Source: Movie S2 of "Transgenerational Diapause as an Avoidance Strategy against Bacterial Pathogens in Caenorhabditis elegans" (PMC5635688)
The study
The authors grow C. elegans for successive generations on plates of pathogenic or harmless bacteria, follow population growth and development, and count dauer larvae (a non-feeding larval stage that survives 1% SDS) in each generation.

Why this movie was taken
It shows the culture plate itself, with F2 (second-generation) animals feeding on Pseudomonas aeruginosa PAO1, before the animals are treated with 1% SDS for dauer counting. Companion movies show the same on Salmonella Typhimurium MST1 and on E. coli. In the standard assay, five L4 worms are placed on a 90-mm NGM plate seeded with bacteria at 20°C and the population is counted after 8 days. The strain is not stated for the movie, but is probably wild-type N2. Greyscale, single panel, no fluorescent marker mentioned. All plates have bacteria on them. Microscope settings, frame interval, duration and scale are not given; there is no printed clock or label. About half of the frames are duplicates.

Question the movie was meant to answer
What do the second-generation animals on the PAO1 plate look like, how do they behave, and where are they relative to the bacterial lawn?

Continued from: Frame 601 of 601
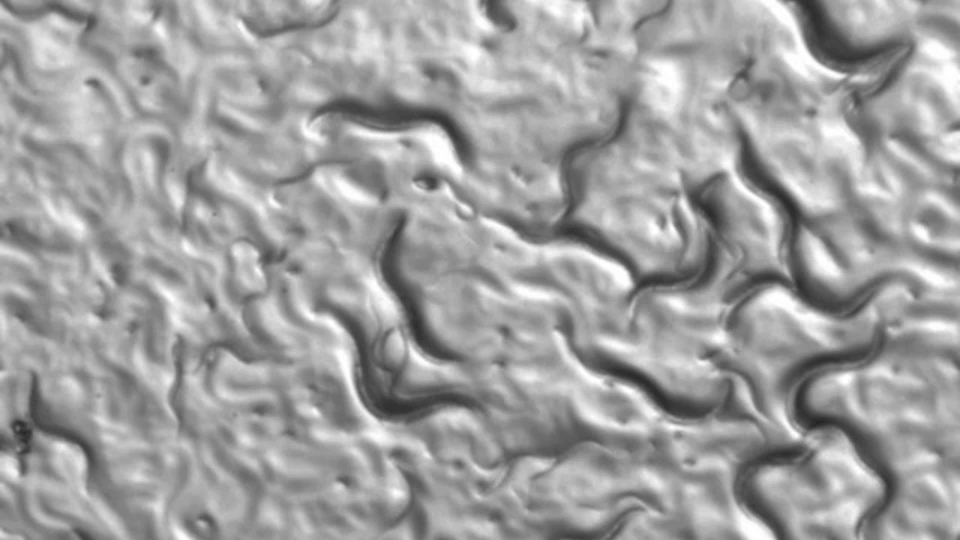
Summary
The system is a crowded F2 *C. elegans* population on *P. aeruginosa* PAO1. Each worm crawls by passing dorsoventral bends along its body-wall muscle, with its furrow limiting side-slip. Early on (frames 1–9), most worms only bend their tips, which is probably local searching. Slow crawling is clear by frame 57, and by frame 111 several worms have left empty grooves. The fullest sequence belongs to one bent worm. It slides across the S-shaped worm by about a third of a body length until frames 81–89, backs out over most of a body length by frame 185, bends into a closed loop by 223–263, threads its body through that bend by about 301 and, after a short back-up (305–341), leaves in a new direction. This fits a reversal followed by an omega turn. From about frame 339 to the end, crawlers meet, overlap and separate: the slender worm reaches the S-shaped worm by 399, backs away by 513 and returns by 563, while the worm that turned goes back over its arch and leaves the overlapping group. In the last interval (563–601) the S-shaped worm reverses along a vacated groove. At least one worm barely travels throughout. In other work, long reversals often lead into such a turn (PMC3614513), and motor-state neurons inhibit each other, which keeps the timing flexible (PMC7338056). No frame interval is given, so speeds cannot be stated.

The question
The movie answers this partly. On behaviour it is fairly clear: F2 animals of mixed size are well toned and crawl, reverse, make deep turns and overlap (frames 111, 185, 263, 459, 601). On appearance it is limited: stout and slender worms and probable small larvae are present, but stage-defining anatomy is not resolved. On position it is weak: the soft, furrowed surface suggests that they are on the lawn, but no edge or bare agar appears, so preference or avoidance cannot be judged. Feeding, gut colonisation and dauer identity are not shown. In the companion *E. coli* movie, worms of mixed size also crawl, touch and leave a furrowed surface, so none of these features is specific to PAO1. The *Salmonella* movie differs more, with many slender worms in dense tangles not seen here. Each movie is a single field with unstated scale and timing, so this is not a measured effect of the bacteria.

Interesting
First, one worm left of the upper centre keeps its trunk almost in place from frame 1 to 601 while one tip bends again and again. That argues against full quiescence, as in moulting sleep or paralysis, and fits dwelling, a state that larvae can hold for long periods while awake (PMC3699835). A resting dauer or an ill worm is still possible. I am confident of the stillness and the tip movement, not the cause. Prodding it, filming pharyngeal pumping and then testing that individual in SDS would separate these.

Second, worms sometimes enter vacated furrows (frames 513, 601) but also cross open surface (339, 563), and one shallow groove faded (153). Tracks may guide crawling mechanically or carry chemical cues. I am moderately sure of the reuse and unsure of guidance. Comparing headings on real tracks, clean moulded grooves and smooth lawns would test it.

Third, contact has mixed outcomes: crossing a neighbour and then backing out (57–185), sliding past (339), sustained overlap (399–459), or backing away (513, 601). The bent worm reversed only after a long stretch of contact, so first touch was not its trigger. Crowding may dull touch responses, or these reversals may be spontaneous. Confidence is low because encounters are few. Counting reversals after contact against matched contact-free periods, in wild type and touch-defective *mec-4* mutants at several densities, would help.

